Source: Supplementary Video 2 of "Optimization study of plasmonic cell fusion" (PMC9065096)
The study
The authors attach 20 nm gold nanospheres to MDA-MB-468 human breast cancer cells through anti-EGFR antibodies, then irradiate the culture with 45 fs laser pulses at 550 nm, intended to disrupt membranes near the particles and make neighbouring cells fuse. They vary particle concentration, pulse fluence and culture handling, and test fusion efficiency and cell viability.

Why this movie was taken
It follows a treated culture at late times. In this part of the study the medium was replaced 1 h after irradiation and then every 12 h, to remove dead cells. The images are grey-scale phase contrast (10x objective, NA 0.3), with no fluorescent marker; cell borders appear as bright curves, and dead or detached cells as smaller, brighter circles. The printed clock runs from 48.0 to 71.0 h, presumably counted from irradiation. The file has 28 frames, on average a little under 1 h apart. No scale bar is visible, and the exact particle concentration and fluence for this movie are not stated.

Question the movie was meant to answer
What shapes do fused and unfused cells have at this stage, and how, if at all, do they move?

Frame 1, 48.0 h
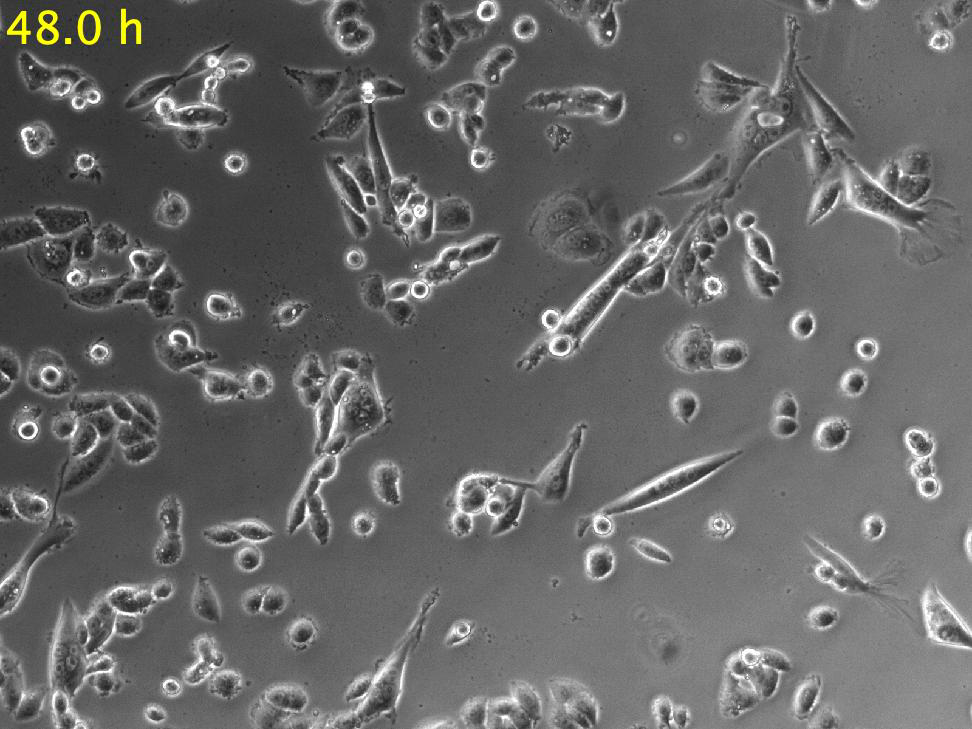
This culture holds MDA-MB-468 cells, an epithelial breast cancer line known to carry very high EGFR levels, so anti-EGFR antibodies can place gold densely on their surfaces. Where two gold-bearing membranes touched, the pulses were meant to open both. Resealing across the contact would pool cytoplasm and nuclei under one membrane, and the joined cortex and cytoskeleton would then have to settle into a new shape. Two days later, the question is what shapes result and whether those cells can still crawl.

The survivors are attached but sparse, with much bare substrate between them. Small, compact cells press together in islands with bright borders between neighbours, as expected of unfused epithelial cells that keep their contacts. Among them lie far larger cells: long spindles and rods, a broad polygonal cell with a granular interior, and a branched cell enclosing a bright, vacuole-like body. Their size makes them fusion candidates, but without a membrane or nuclear marker, failed division or unusual spreading remains possible. Some are clearly polarised: one at the upper right spreads a fan-shaped lamella, and another at the lower right ends in fine fibres, probably retraction fibres. Small, bright round cells are probably dead or detaching, though a few could be in mitosis.

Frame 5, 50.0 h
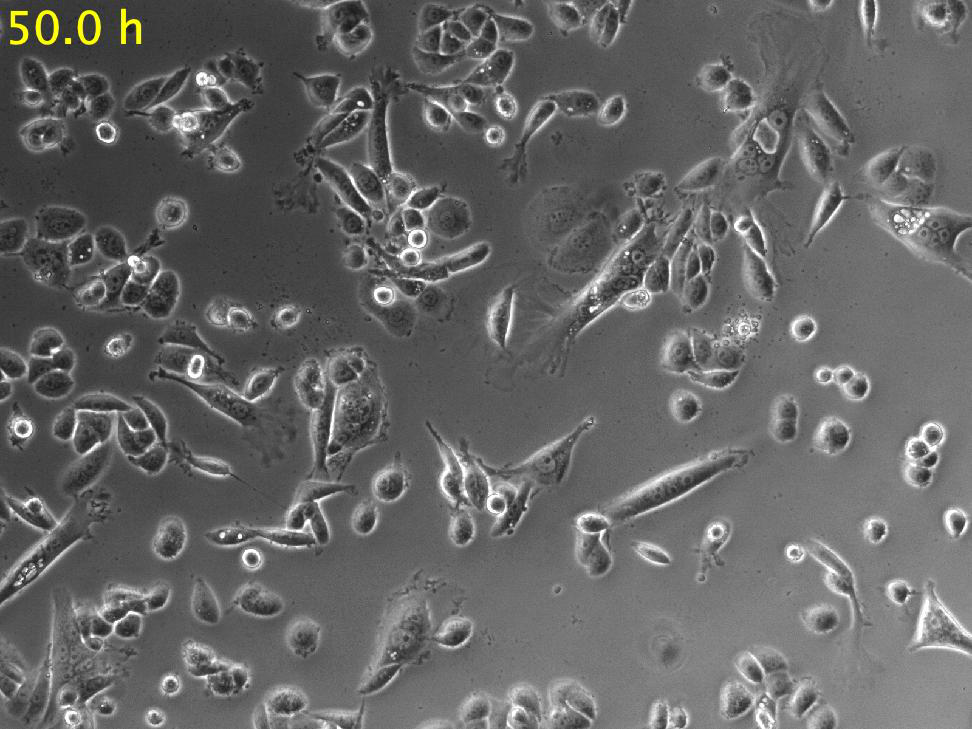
The giant cells are motile: several have turned from compact rods or spindles into flat, polarised crawlers within two hours. The central rod loses its narrow tip, flattens, and by 50.0 h pushes a broad, thin lamella over bare substrate. Actin polymerisation against the membrane, with new adhesions beneath, probably drives this. A small cell that emerged at the rod's tip, probably a rounded cell re-spreading there, now lies as a crescent just ahead of the lamella.

Flattening also exposes the interior: several round, nucleus-like bodies appear along this rod and in the vacuolated fan-shaped cell at the upper right. That strengthens the case for multinucleate cells, though failed division could also produce them. The upper-right cell has withdrawn its fan and shifted outward, so polarity is being rebuilt, not fixed.

Not every giant responds: the long spindle farther down stays rod-like, becoming only blunter. Small cells rearrange within islands, and one beside a small group breaks into bright granules, probably dying. No new fusion is evident.

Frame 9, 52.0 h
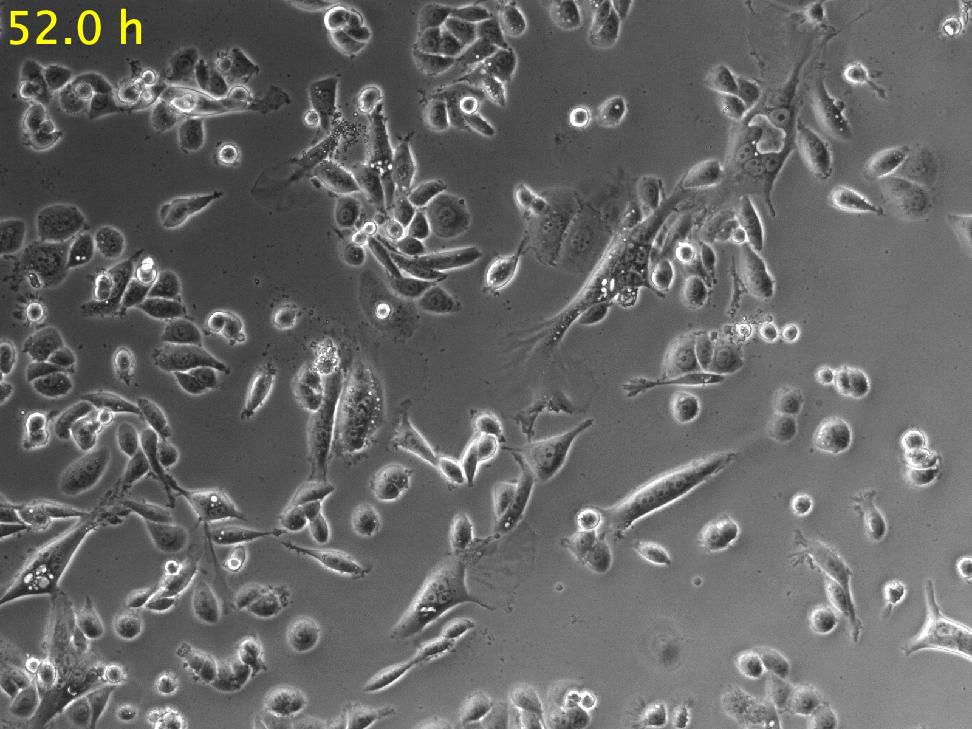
The giant cells move by repeatedly building and dismantling a front, not by steady gliding. The central giant pushes its lamella farther until about 50.5 h, then draws it back; by 52.0 h a shorter, ribbed fan remains. Probably adhesions at the front failed to hold while actomyosin pulled the edge in. The lower-middle giant keeps its front, rebuilding it on one side as its body narrows behind. The vacuolated cell at the right has almost left the field, so some giants do travel. The long rod stays rod-like and nearly in place.

Small cells are equally active. In the upper-left cluster, a lamella shreds, curls up and is replaced by a broad, smooth sheet, while a neighbouring cell breaks into granules within an hour, consistent with apoptosis. Near the centre, a bright round cell becomes a doublet by 51.5 h and begins flattening, probably a division: not every round cell is dying. No fusion is evident, even where giants touch neighbours.

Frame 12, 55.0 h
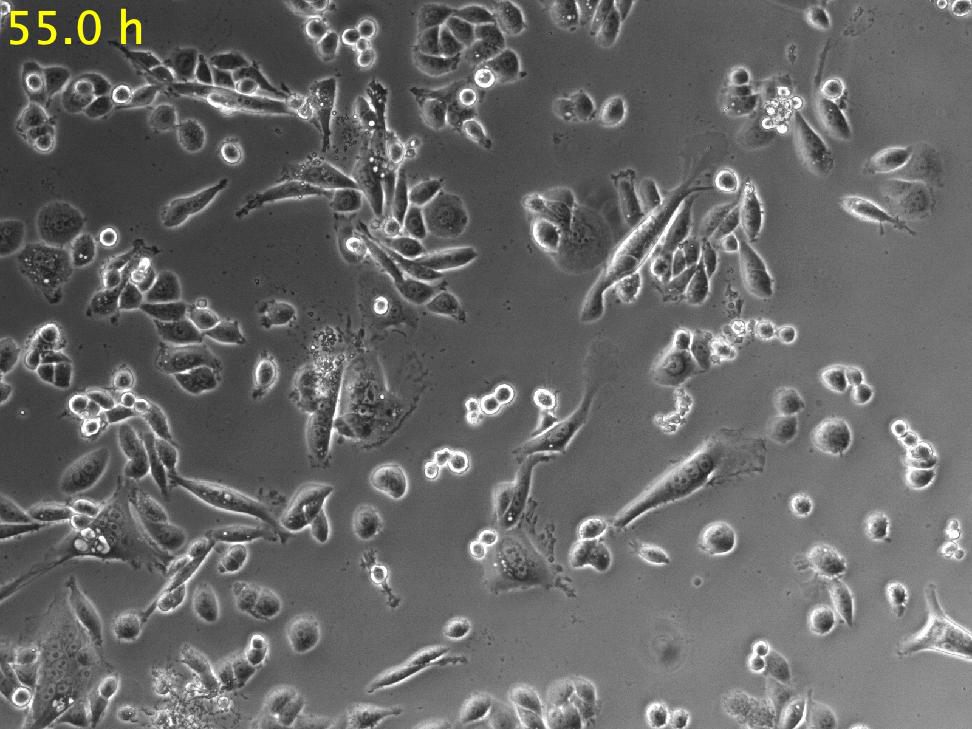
Giant cells can reverse polarity, but they can also die abruptly. The central giant stretches its old front into a stalk with a shrinking, ragged fan. By 55.0 h it has pulled the stalk in as a blunt tail and pushes a new lamella from the opposite end. Probably the old front lost adhesion and actomyosin contraction turned it into a rear, freeing actin and Rac-type signalling for the other pole.

The multinucleate-looking branched giant at the upper right is intact at 53.0 h, a blebbing heap at 54.0 h and a cluster of bright bodies at 55.0 h, consistent with apoptosis. Its loss just before the reversal may have freed substrate, though one case cannot show cause.

The long rod now opens a lamella at one end, so its earlier immobility was a pause. The lower-middle giant shifts and flattens, while a giant at the lower left spreads, exposing many nucleus-like bodies without visible internal borders, strong but unlabelled evidence of multinucleation.

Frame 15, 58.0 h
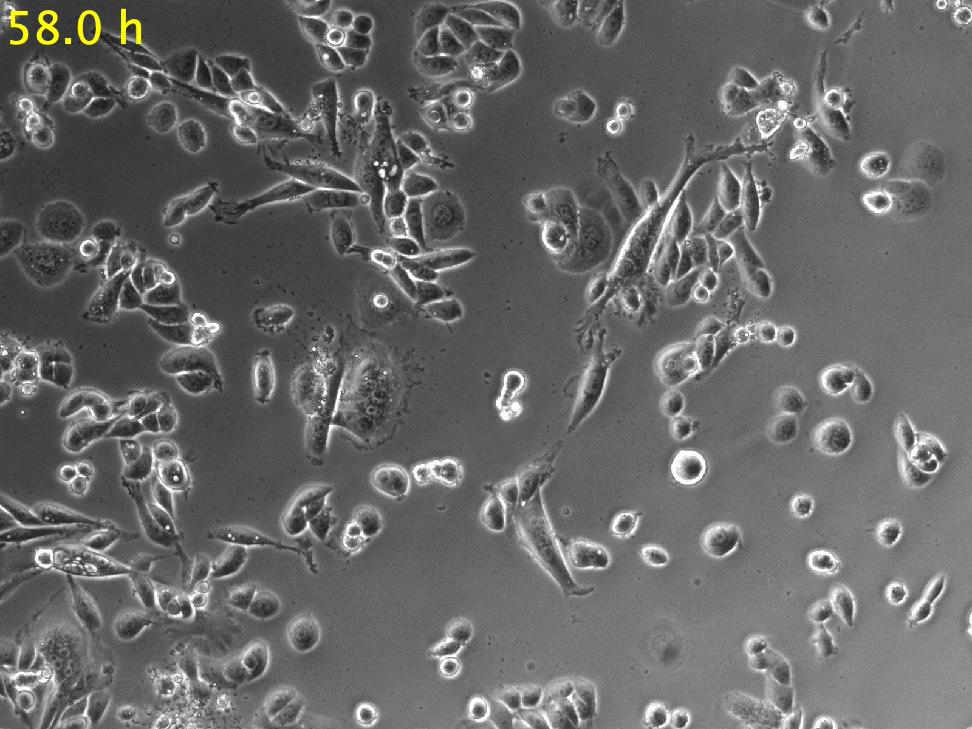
Giant cells lose and rebuild polarity within hours, and one now gives up spreading altogether. The long rod, with a lamella and a row of nucleus-like bodies at 55.0 h, loses that front by 56.0 h, shortens to a thick sausage and is a large, smooth, bright sphere by 58.0 h. Its adhesions have probably released while cortical actomyosin contracted. The smooth outline fits mitotic rounding, but early death or detachment remains possible. A three-armed giant at the lower right margin is gone by 56.0 h, with a bright, rounded edge near its place, so it may be rounding too.

On the left, a broad, flat cell with apparently two nuclei rounds up by 57.0 h and is three joined round cells at 58.0 h, probably a tripolar division. In other lines, binucleate tetraploid cells can divide this way (PMC3208627), so this may be a small fused cell or the product of a failed division.

The central giant keeps its new polarity: its broad lamella narrows to a forked arm reaching the island where the branched giant died. The lower-middle giant and the vacuolated giant on the left contract from flat polygons to spindles, probably as lateral adhesions fail, showing that neither shape is a fixed mark of fusion. No new fusion is evident.

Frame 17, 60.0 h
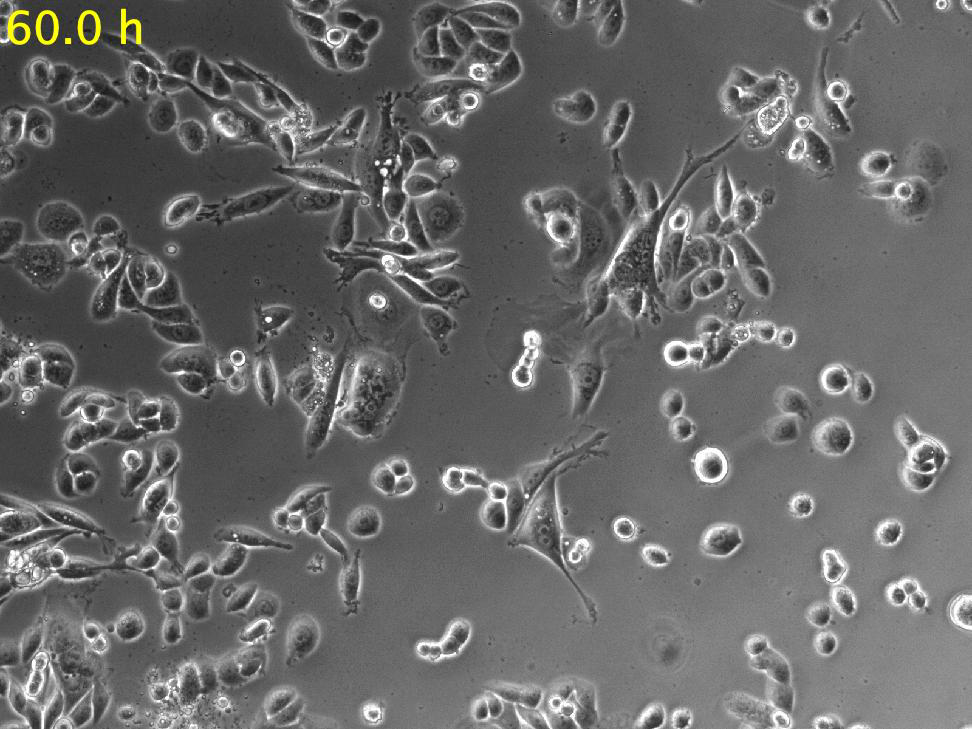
The giant cells keep remodelling, and shape again proves temporary. The central giant draws most of its body back from the forked arm: by 60.0 h its granular bulk and nucleus-like bodies sit in a broad wedge at the opposite end, and the arm is a thin stalk. Probably actomyosin is pulling the contents toward the firmer adhesions. Below it, a narrow spindle with a ruffled tip opens a very thin, wide lamella within an hour and shortens, though the giant's foot overlaps there. The flat multinucleate-looking giant left of centre pulls in its ragged fringe and becomes compact.

The vacuolated giant on the left withdraws toward the field edge, so the bright vacuoles it has carried for hours end up in a tight cluster by 60.0 h. Contraction alone could do this, and there is no blebbing to show death. The large sphere neither divides nor respreads in two hours, so delayed mitosis or detachment both remain possible. By contrast, the three joined cells on the left flatten by 59.0 h into an islet of three bordered cells, as expected if a three-way division gave daughters that are viable at least so far. No fusion is evident.

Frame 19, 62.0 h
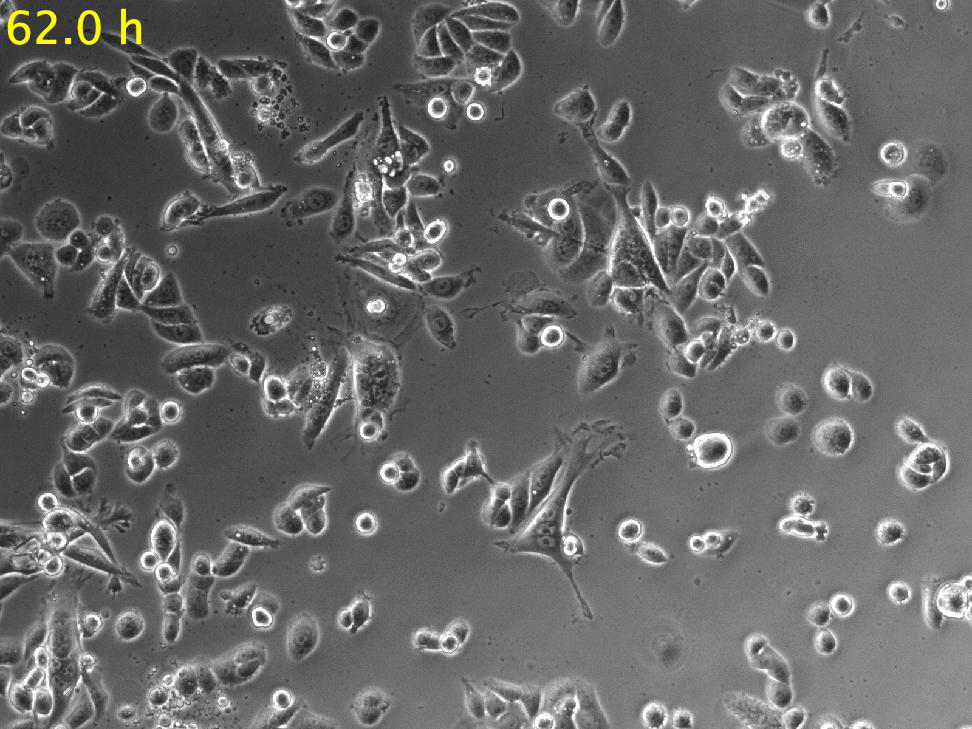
The central giant now loses its forward arm. At 61.0 h a thin forked strand still reaches the far island but appears separate from the body; by 62.0 h it is gone, leaving a compact, granular triangle. Continued contraction against adhesions still holding at the tip probably thinned and broke the arm, though complete retraction between frames is possible. The giant is already probing elsewhere: a thin, straight process now seems to run from its left flank across two flat cells onto bare substrate. Its upper stalk meets a small cell, but visible borders give no evidence of fusion.

The lower-middle giant widens its narrow stalk into a ruffled fan while its nucleus-like bodies and tail stay behind, so protrusion has not yet pulled the cell along.

Small cells switch states too: beside the central giant, a bright chain spreads into a flat cell with a lamella plus a round neighbour. A flat, disc-like cell in the upper-middle cluster rounds up within an hour, possibly entering mitosis. The large sphere becomes oval but remains undivided, while an upper-left cell breaks into granules, probably dying.

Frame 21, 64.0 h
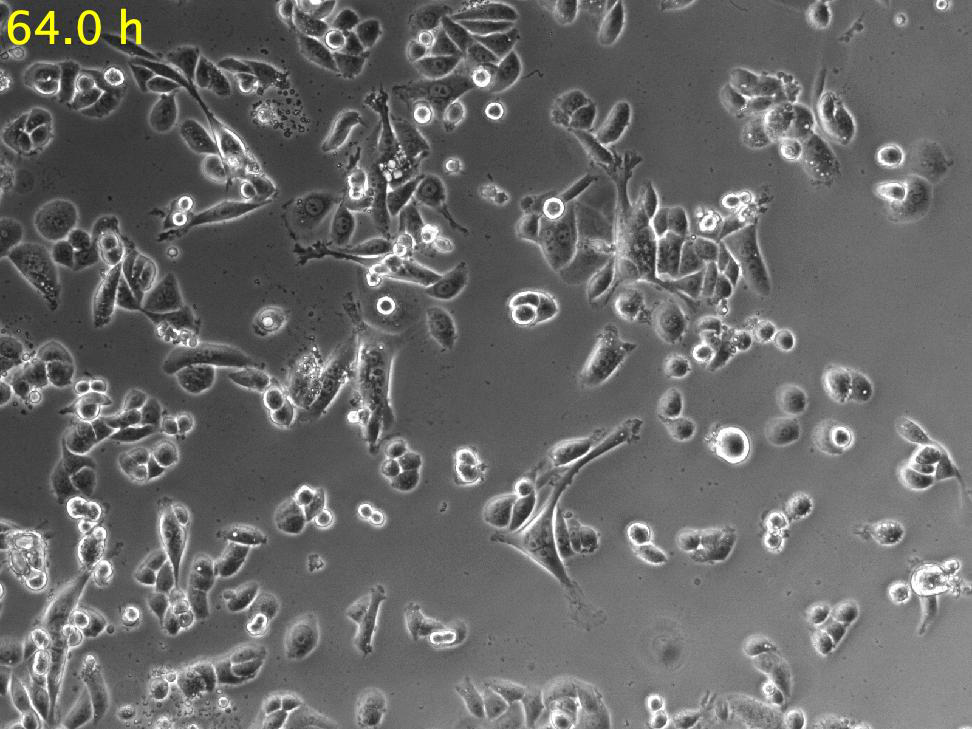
The central giant appears to throw out a new arm and lose it within two hours. At 63.0 h the thin process on its left side ends in a broad, antler-like fan on bare substrate, joined to the body by a straight thread; by 64.0 h the fan is gone, a granular knot lies against the giant's flank where the thread ran, and a small fragment remains near the fan's old place. Probably the thread failed under tension and recoiled, pinching off a piece of cytoplasm, though the fan could belong to a separate cell crossing there. The upper stalk keeps its contact, ruffling beside the small cell with a border still visible.

The lower-middle giant swaps ends. The fan it built by 62.0 h narrows to a pointed arm at 64.0 h, while its former tail spreads a small, thin lamella. Its nucleus-like bodies stay near the middle, so this is a contest between two ends and not yet travel. The giant left of centre narrows from a flat polygon to a spindle.

One isolated small cell below centre is single at 63.0 h and a doublet at 64.0 h, probably a division. The large sphere, about 1.6 times as wide as a rounded small cell nearby and so roughly four times its volume, has drifted but remains undivided after six hours. That makes ordinary mitosis unlikely; mitotic arrest or detachment fits better.

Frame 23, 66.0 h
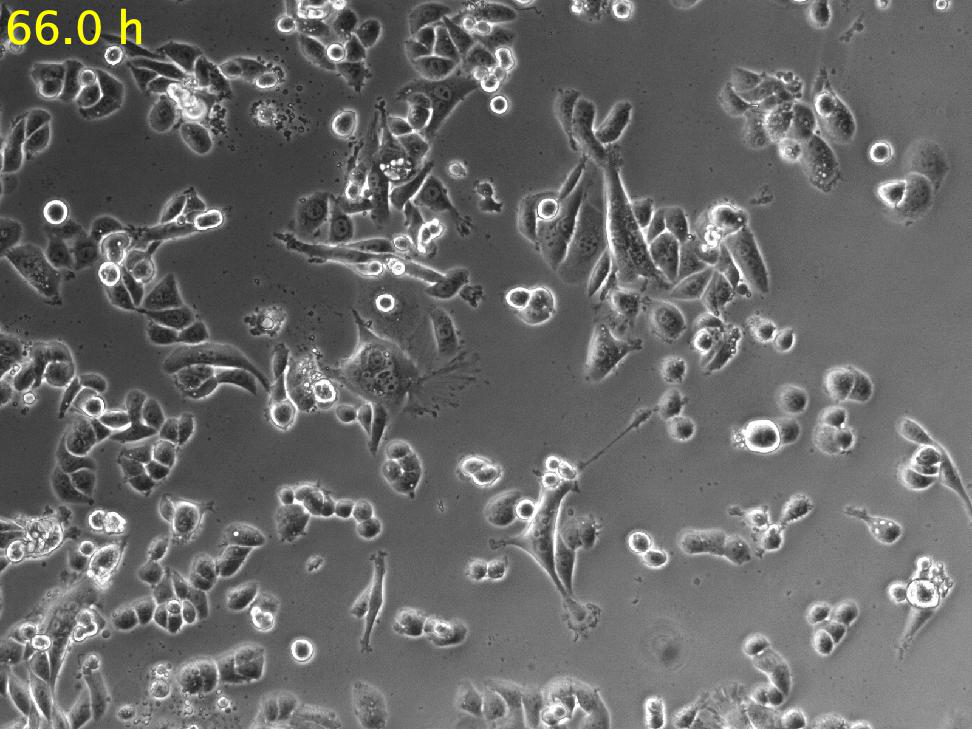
The giant left of centre spreads out of its spindle phase within an hour. By 65.0 h its body is flat with a very thin, wide skirt, and its nucleus-like bodies lie clustered with no visible borders between them. By 66.0 h the skirt on its right is a fan of fine fibres, probably retraction fibres left as the sheet pulls back from points that still hold.

The lower-middle giant's contest ends with the upper front collapsing: that arm thins to a thread touching a small cell pair, probably drained by contraction, while the opposite front also narrows to a ruffled foot. The central giant lengthens into a spindle and stays against the small cells at its upper end, with borders still visible.

The large sphere stays undivided, and a neighbour shows how unusual that is: a small cell that was round at 64.0 h is a bright doublet at 65.0 h and two flattened daughters at 66.0 h, a division completed within about two hours. The earlier isolated doublet also flattens, supporting division there. In the upper left, a long strand disappears by 65.0 h and a bright, folded mass sits in the cluster above, probably recoil or death. No fusion is evident.

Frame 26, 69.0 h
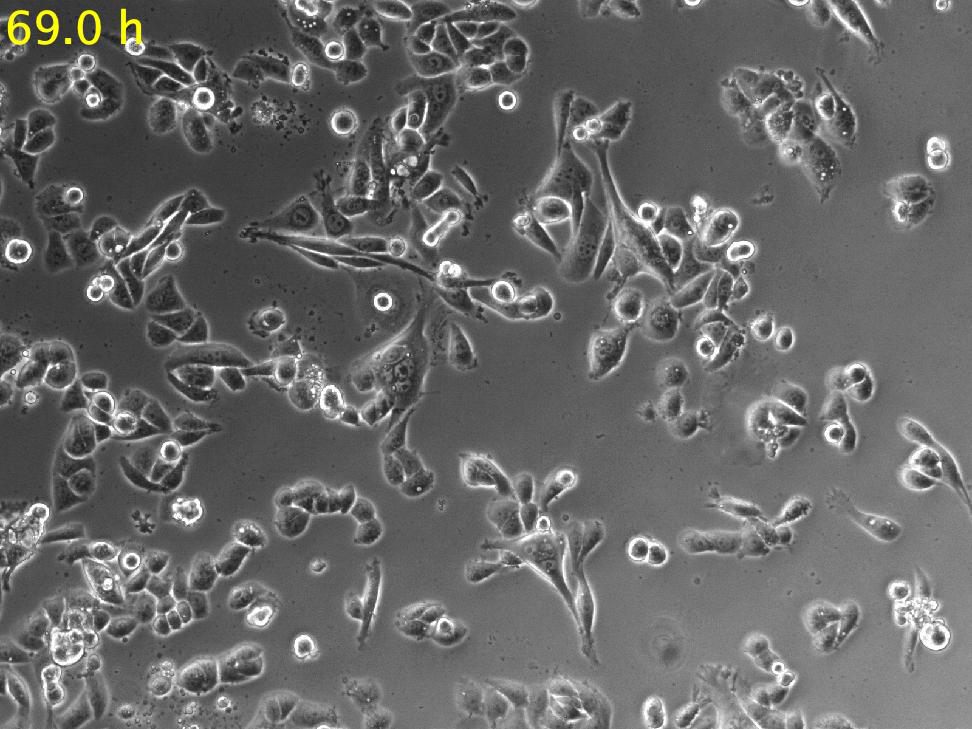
The giants are again pulling in, each at its own pace. The giant left of centre finishes losing its fibre-fringed skirt by 68.0 h and elongates across the old front, its nucleus-like bodies staying grouped at mid-body. Probably adhesions at its two ends now carry the contractile load. The lower-middle giant keeps its thread through 67.0 h and loses it by 68.0 h, while the small cells it touched stay behind: contact ended without merging. Its body then widens into a granular triangle.

The lower-left giant's broad body disappears within an hour, leaving a large, lobed, bright mass, probably rounding or early death.

The long-undivided sphere is still round at 67.0 h, nine hours after it formed, then becomes a lobed heap with granular debris at 68.0 h and by 69.0 h lies flat between its two small neighbours, with a faint, thin sheet spreading from it. Its adhesions have re-formed, so the rounding was not irreversible detachment. The bright borders at 69.0 h could mark daughters of a late division or only the edges of the neighbours already there. A second large, round cell near the right margin stays round from 67.0 to 69.0 h beside a heap of bright blebs.

Among small cells, an upper-left sphere becomes a doublet, probably dividing, while a lower-left one rounds and blebs, probably dying. No fusion is evident.

